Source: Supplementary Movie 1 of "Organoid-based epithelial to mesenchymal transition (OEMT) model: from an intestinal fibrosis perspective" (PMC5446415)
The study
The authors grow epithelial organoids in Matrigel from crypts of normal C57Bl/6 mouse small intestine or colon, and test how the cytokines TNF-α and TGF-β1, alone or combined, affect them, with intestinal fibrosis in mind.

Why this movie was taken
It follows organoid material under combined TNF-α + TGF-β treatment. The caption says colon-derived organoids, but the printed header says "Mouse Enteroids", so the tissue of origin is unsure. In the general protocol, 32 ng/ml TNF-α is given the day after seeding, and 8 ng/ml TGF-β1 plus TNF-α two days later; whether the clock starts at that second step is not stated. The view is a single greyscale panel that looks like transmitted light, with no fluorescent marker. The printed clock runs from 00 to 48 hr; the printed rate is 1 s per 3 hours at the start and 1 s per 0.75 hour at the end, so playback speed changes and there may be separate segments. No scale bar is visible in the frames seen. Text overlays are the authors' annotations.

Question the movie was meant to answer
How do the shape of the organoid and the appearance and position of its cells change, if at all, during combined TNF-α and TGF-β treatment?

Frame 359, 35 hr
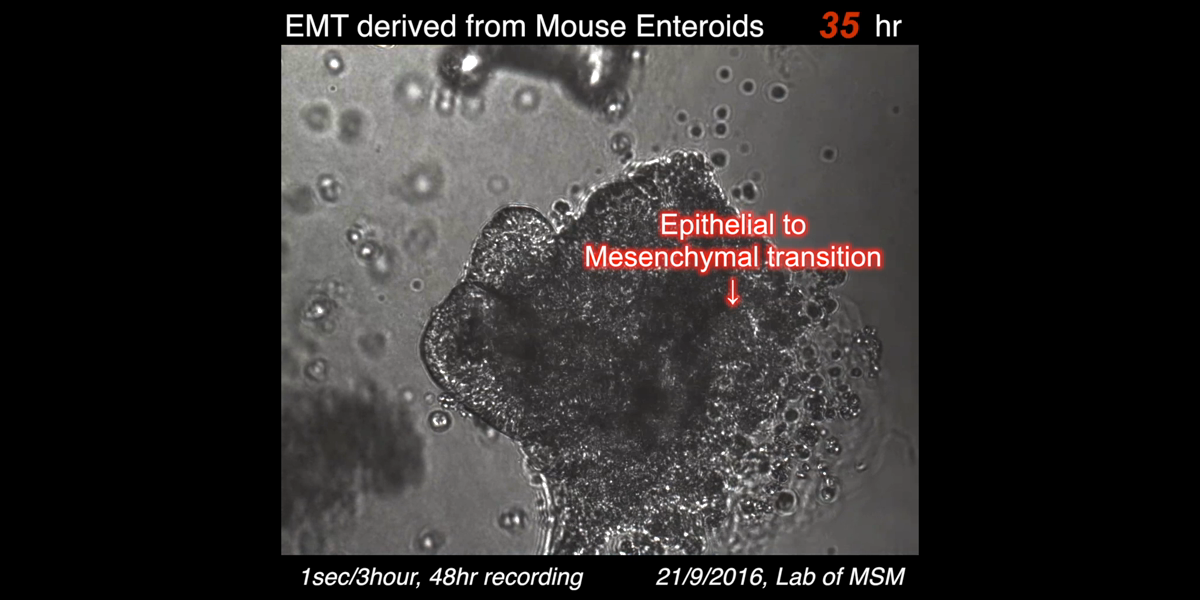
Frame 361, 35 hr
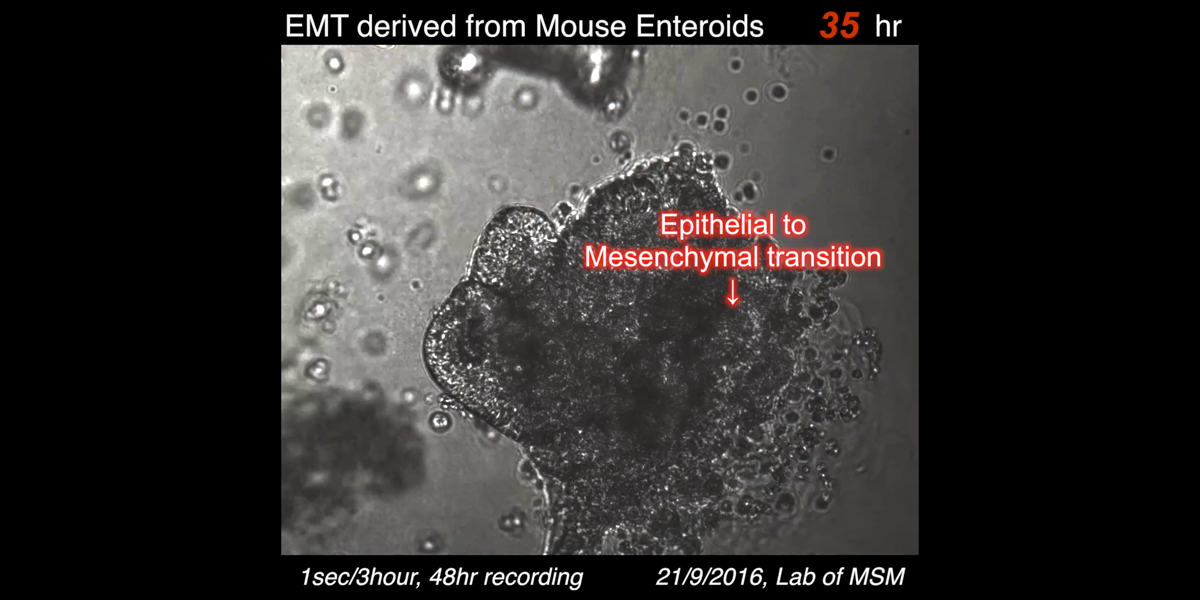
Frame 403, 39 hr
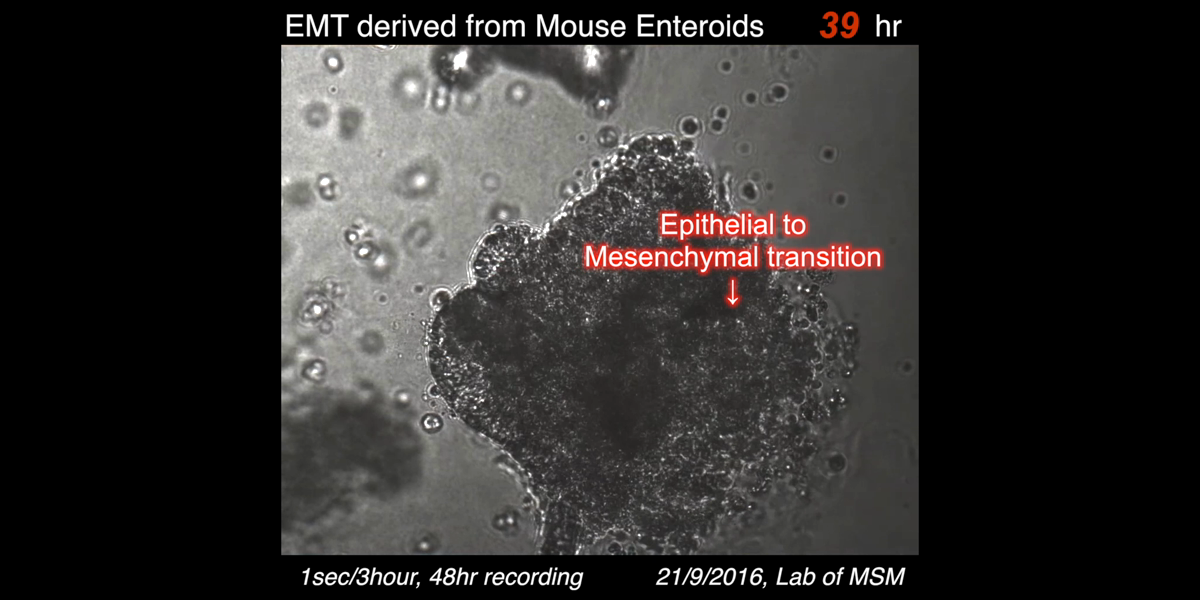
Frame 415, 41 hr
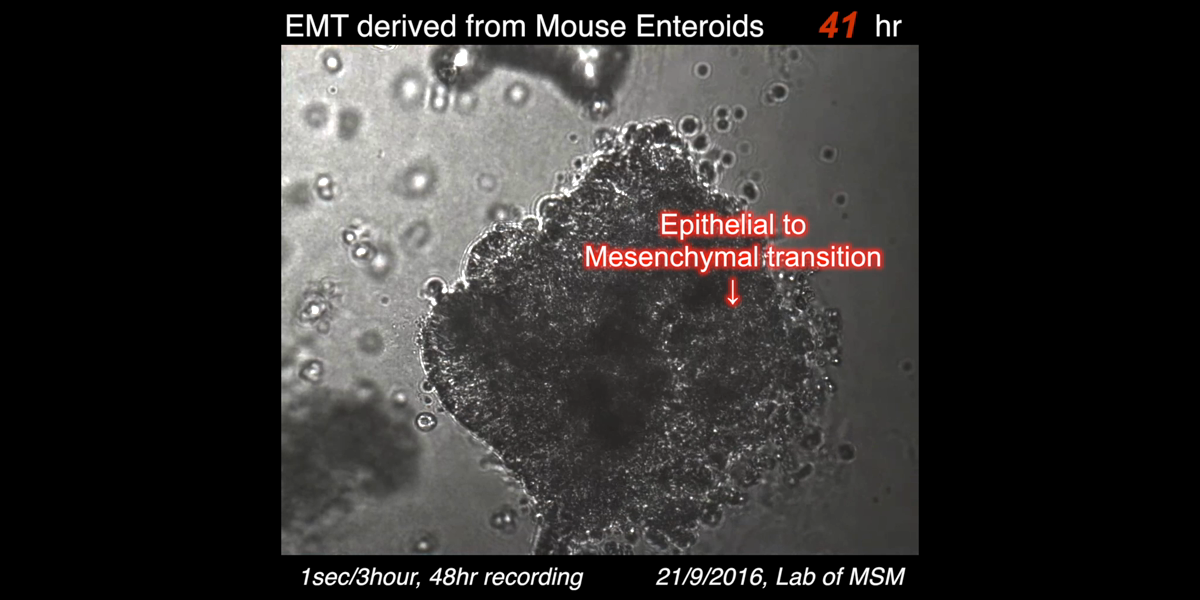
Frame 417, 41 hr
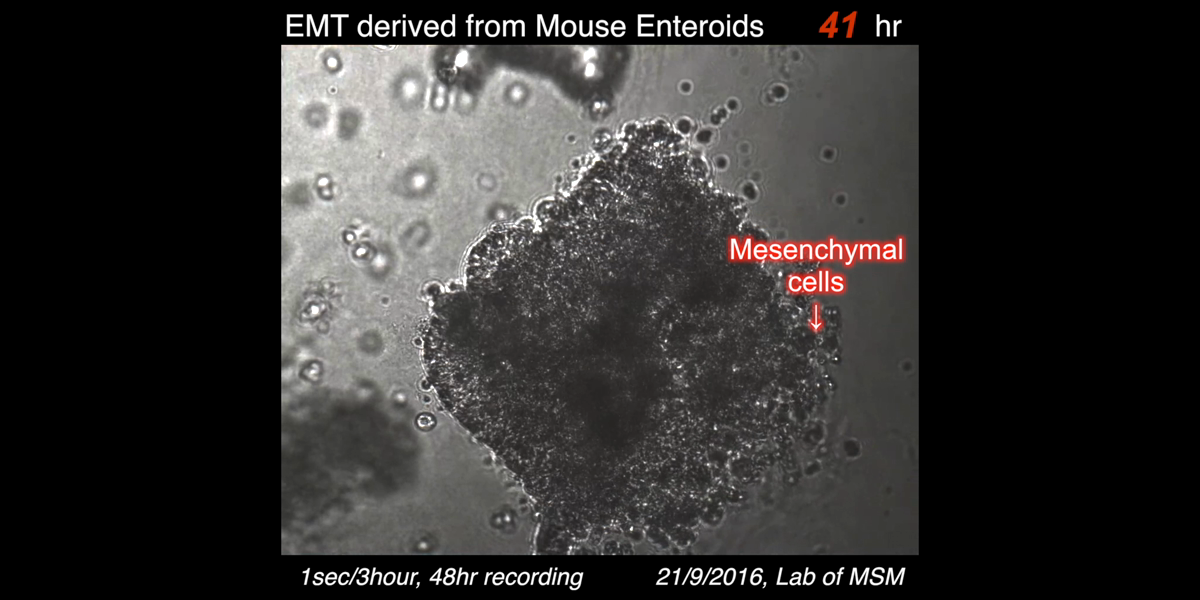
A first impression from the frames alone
The upper tip extends toward a neighbouring dark mass, as if joined to it by a tensed matrix bridge that later slackens. Frames: while the intact side lobes have drawn inward, the upper tip advances toward the dark mass and sharpens to a point by 43-46 hr. Faint straight lines and parallel strands lie beyond it, and a chain of particles appears between the mass and the upper flank late on. More of the mass is visible late than at the start. After 46 hr the tip blunts and the strands settle against the flank. Established: contractile tissues in fibrous gels can align matrix between them and pull on each other. Inference: this could be such a bridge, relevant to fibrosis. Matrigel is less fibrous than collagen, and the mass may be a bubble or debris at another depth.

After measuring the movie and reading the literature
Organoid tip rises while surrounding gel retreats
In this one movie the organoid's upper tip does rise and sharpen, but the gel and its dark neighbour move away from it rather than toward it, and the supposed slackening at 46 hr coincides with a cut and a change of focus.

What could not be tested comes first. There is one organoid, no control movie, no z-stack and no scale bar. Whether the dark mass lies in the same plane, and whether any strand carries force, is unknown.

The finding proposes that the organoid's upper tip is drawn toward a dark neighbour by a tensed matrix bridge that later slackens. The tip movement is real: by eye, the tissue apex rises from y~147 at frame 331 to y~109 at 435, and a thin spike reaches y~80 at 445-465.

The surroundings do not behave like a shortening bridge. From 331 to 463, 29 of 29 accepted points left of the organoid moved left, 28 by at least 4 px, and a wider set of 16 points, including the mass, shows a smooth gradient of 4-34 px with little vertical motion. The mass foot moves left, away from the tip. A particle between the two moves with the mass, and its distance to the tip does not shrink, about 70 px at 331, 71 at 435 and 79 at 465. Two measurements fit a bridge better: the tip-foot gap falls from about 87 to 67 px by 435 before reopening, and the particle and mass foot close by about 7 px.

The strands need care. A long line stands beside the bud at frame 5, which I take, without proof, for a gel edge or fold. A new kymograph shows that it fades near frame 331, when several fainter lines appear and bunch leftward. My first reading, that these are one line, is therefore withdrawn. The later set emerges at an abrupt change in brightness and focus between frames 329 and 331, so it may be newly formed or only newly visible. Late on, the lines are nearly upright while the tip-foot axis is nearly horizontal, which suits creases in compressed gel better than a cable between the two. The main line moves faster than the mass foot, which I cannot explain. Whether the field right of the organoid is still could not be settled: only 2 of 24 candidates passed.

The slackening falls on the 465/467 cut, where organoid sharpness drops six-fold; afterwards the apex is steady. Much of the extra visibility of the mass is a field shift.

All six figures and the text report disruption and EMT, not mechanics. The nearest paper opened, PMC8115695, describes collagen pulled toward mammary branch tips, mainly opposite to this movement. What remains is a graded gel retreat of unknown cause beside a collapsing organoid, possibly dragging its tip sideways. I reject the bridge reading and score it low.

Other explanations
1. Tensed bridge with mutual pulling (about 6%). For: the tip-foot gap falls from about 87 px (331) to 67 px (435); parallel lines appear in the region; the ring-foot distance shrinks by about 7 px, which a contracting bridge might also do. Against: the mass moves away from the tip, not toward it; the tip-ring distance does not shrink (about 70, 71 and 79 px at 331, 435, 465); the tip-foot gap reopens to about 77 px (tissue) or 94 px (spike) by 465; at that time the tip-foot axis is nearly horizontal while the lines are nearly upright; the slackening is a cut. A tether to something above the field cannot be excluded.
2. One-way drag: the tip sticks to retreating gel (about 20%, can coexist with the best explanation). For: tip dx -33 against foot dx -28. Against: the upward motion has no matching gel motion.
3. Gel released as intact side lobes dissolve. For: near markers moved right before 329 (+29, +15 px) and left afterwards. Against: early fit weak (10 points, R2 0.38); the foot moved left far more than it had moved right. Untested cause.
4. Uniform stage drift. Against: displacement is graded, -1 to -34 px. Part drift is possible because the right side could not serve as a reference.
5. The mass is a bubble or debris in another plane. Not testable here; bright centres and thick dark rims fit a defocused refractile body.

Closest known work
Nearest opened paper: PMC8115695 (passages), human mammary organoids in floating collagen I. Branches pull beads toward their tips with alternating relaxation, align the matrix, and contract toward the organoid body when the matrix is cut by laser. Same: pointed epithelial tip, moving matrix. Differs: bead-tracked pull toward the tip in collagen; here the gel moves away, in Matrigel, in one damaged organoid. Left as new: only an unexplained gel retreat in one movie.
PMC7612859 (passages): Matrigel is mainly linear, and organoids in it deform the matrix less; makes an aligned bridge less expected.
PMC5446415: source, opened.
Search openings only: PMC7192581, PMC4896628 and PMC11078555, spheroid contraction or tensile forces in matrix; PMC6414652, matrix stretch and recoil by migrating cells; PMC11282153, cytokine-treated patient intestinal organoids as a fibrosis model. Not used as tests.

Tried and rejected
Fixed-template tracking failed or hit its search limit for several objects; stepwise tracking with a forward-backward check replaced it. Automatic tip segmentation was dropped. The strand tracker jumped after frame 325, so kymographs were used. My earlier claim that the late strands are the same line seen at frame 5 is withdrawn: the kymograph shows the early line fading at about 331 and other lines appearing. The claim that right-side specks are still is reduced to inconclusive. Tracking a left spur failed; a check returned nothing. Motion across the 329/331 and 465/467 cuts is not read as biology. Not possible here: depth of the mass, laser cutting, ROCK inhibition, untreated control, other organoids. Seven literature searches gave no report of a bridge between intestinal organoids in Matrigel; the search is limited.

